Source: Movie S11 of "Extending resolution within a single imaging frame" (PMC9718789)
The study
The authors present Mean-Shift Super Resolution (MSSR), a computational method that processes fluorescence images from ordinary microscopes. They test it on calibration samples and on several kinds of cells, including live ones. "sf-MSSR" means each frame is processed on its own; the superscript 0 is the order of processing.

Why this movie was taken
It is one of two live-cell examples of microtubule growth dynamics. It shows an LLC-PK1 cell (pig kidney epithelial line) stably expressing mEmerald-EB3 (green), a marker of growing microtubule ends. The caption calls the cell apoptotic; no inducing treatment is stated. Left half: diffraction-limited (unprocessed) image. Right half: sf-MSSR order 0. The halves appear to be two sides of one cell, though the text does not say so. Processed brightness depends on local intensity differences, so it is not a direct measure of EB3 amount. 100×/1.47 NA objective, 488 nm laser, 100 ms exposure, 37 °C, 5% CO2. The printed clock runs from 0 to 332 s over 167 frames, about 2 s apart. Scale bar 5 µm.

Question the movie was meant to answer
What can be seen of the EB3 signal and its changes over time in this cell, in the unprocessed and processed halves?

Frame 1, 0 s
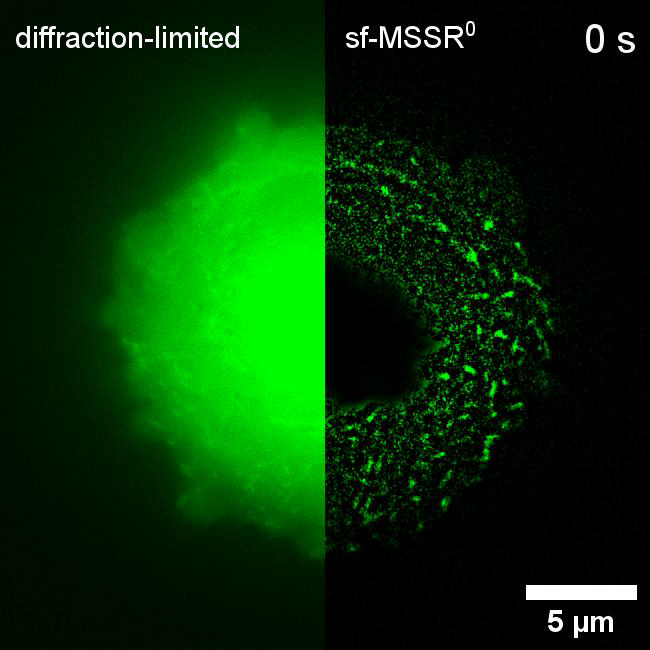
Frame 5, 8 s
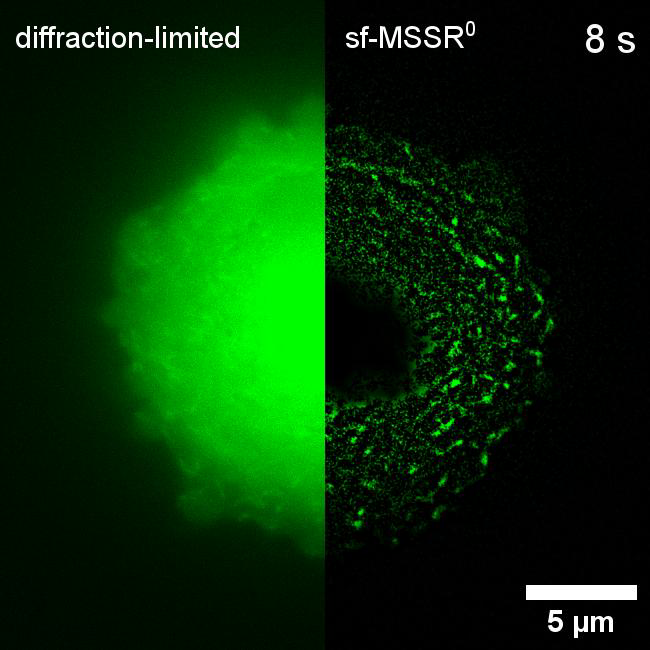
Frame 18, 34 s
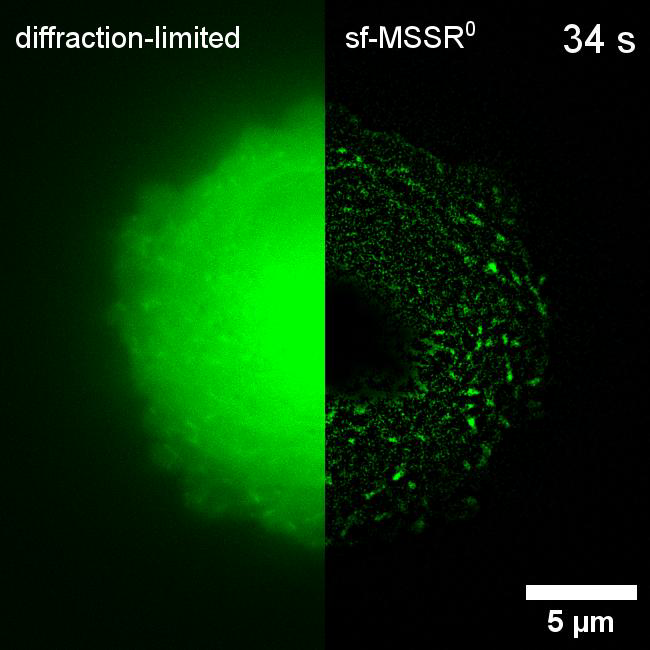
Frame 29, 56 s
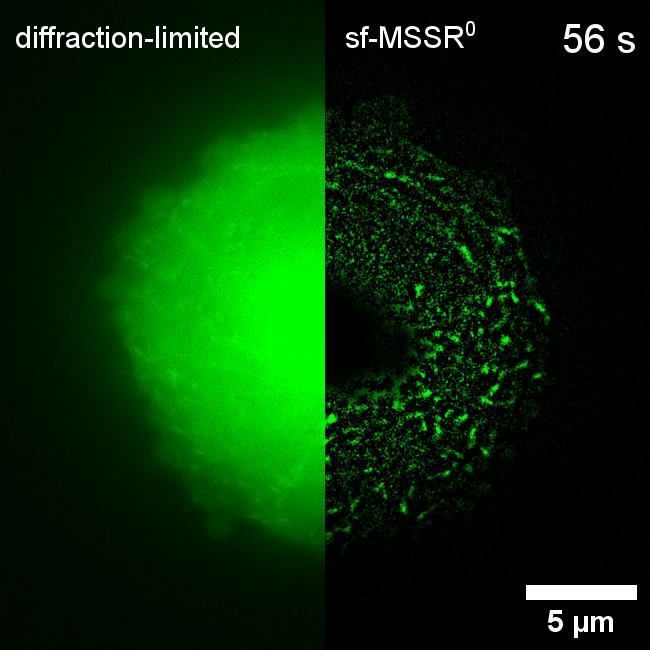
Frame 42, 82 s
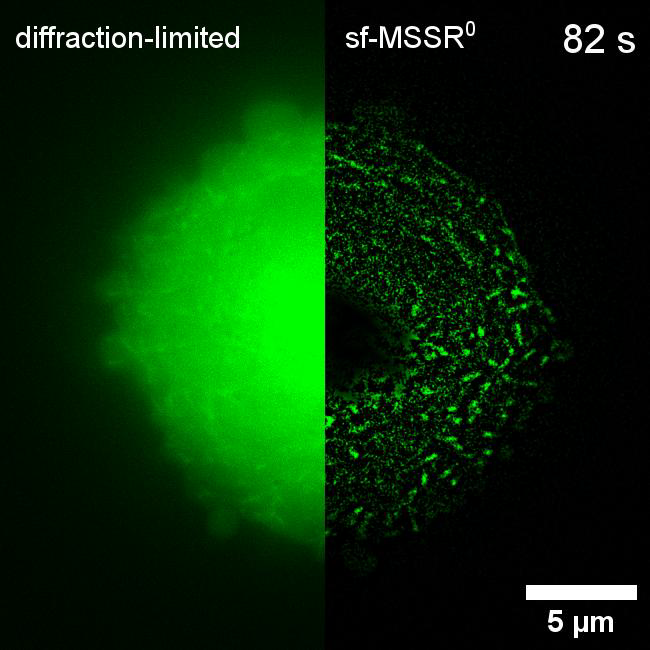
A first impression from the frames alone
The inner EB3 arc may outline the nucleus, not the cortex. Seen: a smooth oval zone holds only fine speckle and almost no dashes throughout. An inner row of dashes bounds it, curving from the top round to the side (clear at 122, 142, 256 and 332 s). This arc keeps nearly the same place while the outer margin blebs and retracts 1-3 µm beyond it. The unprocessed half has a faintly dimmer curved area at the matching level. The notes attributed such arcs to the cortex. Established: interphase microtubules bend round the nucleus, and growing ends are excluded from it. Inference: at least the inner arc may be a perinuclear track, with only the outer row following the cortex. If so, a nuclear outline that stays smooth and does not shrink for 332 s would argue against advanced apoptotic condensation. A large vacuole, or the curved top of a thick cell leaving the focal plane, could look similar.

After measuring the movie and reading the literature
Inner arc probably outlines an intact nucleus
In the one blebbing kidney cell filmed, a smooth, granule-free oval edged by a nearly motionless arc is probably the nucleus, and its upper, left and side borders barely move in five and a half minutes, but no DNA marker was imaged to prove it.

One cell was filmed and no DNA or lamin marker exists, so the deciding test cannot be run. Scarce comets alone do not prove a nucleus either: in the paper's other EB3 movie, comet scarcity held for only 1 of 2 nuclei after normalisation, and a dim area in its processed half is full of comets. Within those limits, the first reader's pattern is real and the nucleus is the best reading, at about 80%.

In time projections, a smooth oval lies between the dense centre and the upper and side arcs. Growing microtubule ends are scarce there: 0.30 directed tracks per µm² above a shuffled null, against 1.95 at the same radius in the lower half, though zone counts are small and the loosest threshold barely beats its null. The arc's radius varies by 0.05-0.14 µm, while blebs move the margin by 1.1-1.8 µm. That contrast is weaker than it looks, because the body edge under the blebs is also fairly still.

The stronger evidence is anatomical. A dim patch in the unprocessed half has an edge at the same level and joins the processed oval across the midline, making a shape about 10 x 6.5 µm by eye, in the range of two measured nuclei in flat cells. Texture is 0.0042 inside and 0.0083 in equally bright cytoplasm. In the other movie, 2 of 2 nuclei are likewise smoother than their surroundings, and an MSSR-like filter gives 2 of 2 a bright rim. So the "row of dashes", which is partly a persistent ridge, is probably an enhanced nuclear edge with sparse comets along it.

Against this, the dimming is only 6-8%, far less than in flat cells; blurring by the thick cell is inferred. Comets run along the arc and outer band alike, so a perinuclear track is not shown. A vacuole or a cortical fold remains possible.

Left, top and side borders shift by 2.5 px (0.11 µm) or less. The central lower border is hidden by saturation early on, so total nuclear size over time is not measured. The stillness argues against shrinkage during 332 s, not against an earlier or later apoptotic stage.

The paper mentions only blebbing and comet contrast. A review already describes dynamic microtubules in round, blebbing apoptotic cells, including an LLC-PK1-type line. This is ordinary anatomy, useful chiefly as a caution against calling every arc cortical.

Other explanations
1. Cortical arc or curved cell top, about 0.1. For: roughly concentric with the margin; comets run along it as they do in the outer band; the body edge beneath the blebs is also fairly still, so stillness does not exclude it. Against: it stays with a dim, smooth patch; no comparable zone in the lower half; the left border turns inward away from the margin.
2. Large vacuole, about 0.07. For: also EB3-poor and smooth. Against: nuclear size and shape, and no other nucleus candidate in this cell. Not excludable without a marker.
3. Processing artefact alone, about 0.03. The filter does brighten the rim of a dim disc (synthetic) and of real nuclei, so part of the persistent arc is probably edge enhancement; but the underlying edge exists in the unprocessed half.
4. Brightness hiding comets: disfavoured, since comets are found at the same radius in the lower half, with matched unprocessed brightness. Limit: that brightness was measured in the left half and assumed for the right.

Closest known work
Nearest opened: PMC5713361, review of apoptotic cytoskeleton. Same: round, blebbing apoptosis with microtubule remodelling, including LLCPK-1α cells, and the statement that apoptotic microtubules remain dynamic by EB1 time-lapse. Differs: genotoxic-drug-induced; its LLCPK-1α images use tubulin; the passages read do not describe an EB3 outline of a nucleus.
PMC9718789 Movie S10 and Fig. S37 (opened): same line and marker, dim smooth nuclei in flat cells, not remarked on.
PMC8606533 (opened): EB-3 comets in cultured cells; no match for 'nucleus', 'nuclear' or 'LLC'.
PMC4790857 (abstract opening only): microtubule bending in LLC-PK1; nucleus not mentioned there.
Left as new: only that in one blebbing cell the followable borders of a probable nucleus stay put for 332 s. Nuclear exclusion of microtubule ends is established knowledge, not taken from these papers.

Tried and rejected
First tracking linked speckle into false tracks (109 touching the zone); replaced by stricter thresholds and a shuffled-frame null. Speeds from a check are not used. One sector's margin failed in a check (text overlay) and was redone; outer-band registration in a check had low correlation at the side and is not used. Ellipse fits extrapolate over an unconstrained lower edge; not used. Comet scarcity as a nuclear marker came out against the reading: Movie S10 nucleus B was not depleted after normalisation (0.042 vs 0.028). Whole-nucleus area over time could not be measured because saturation hides the lower centre early.

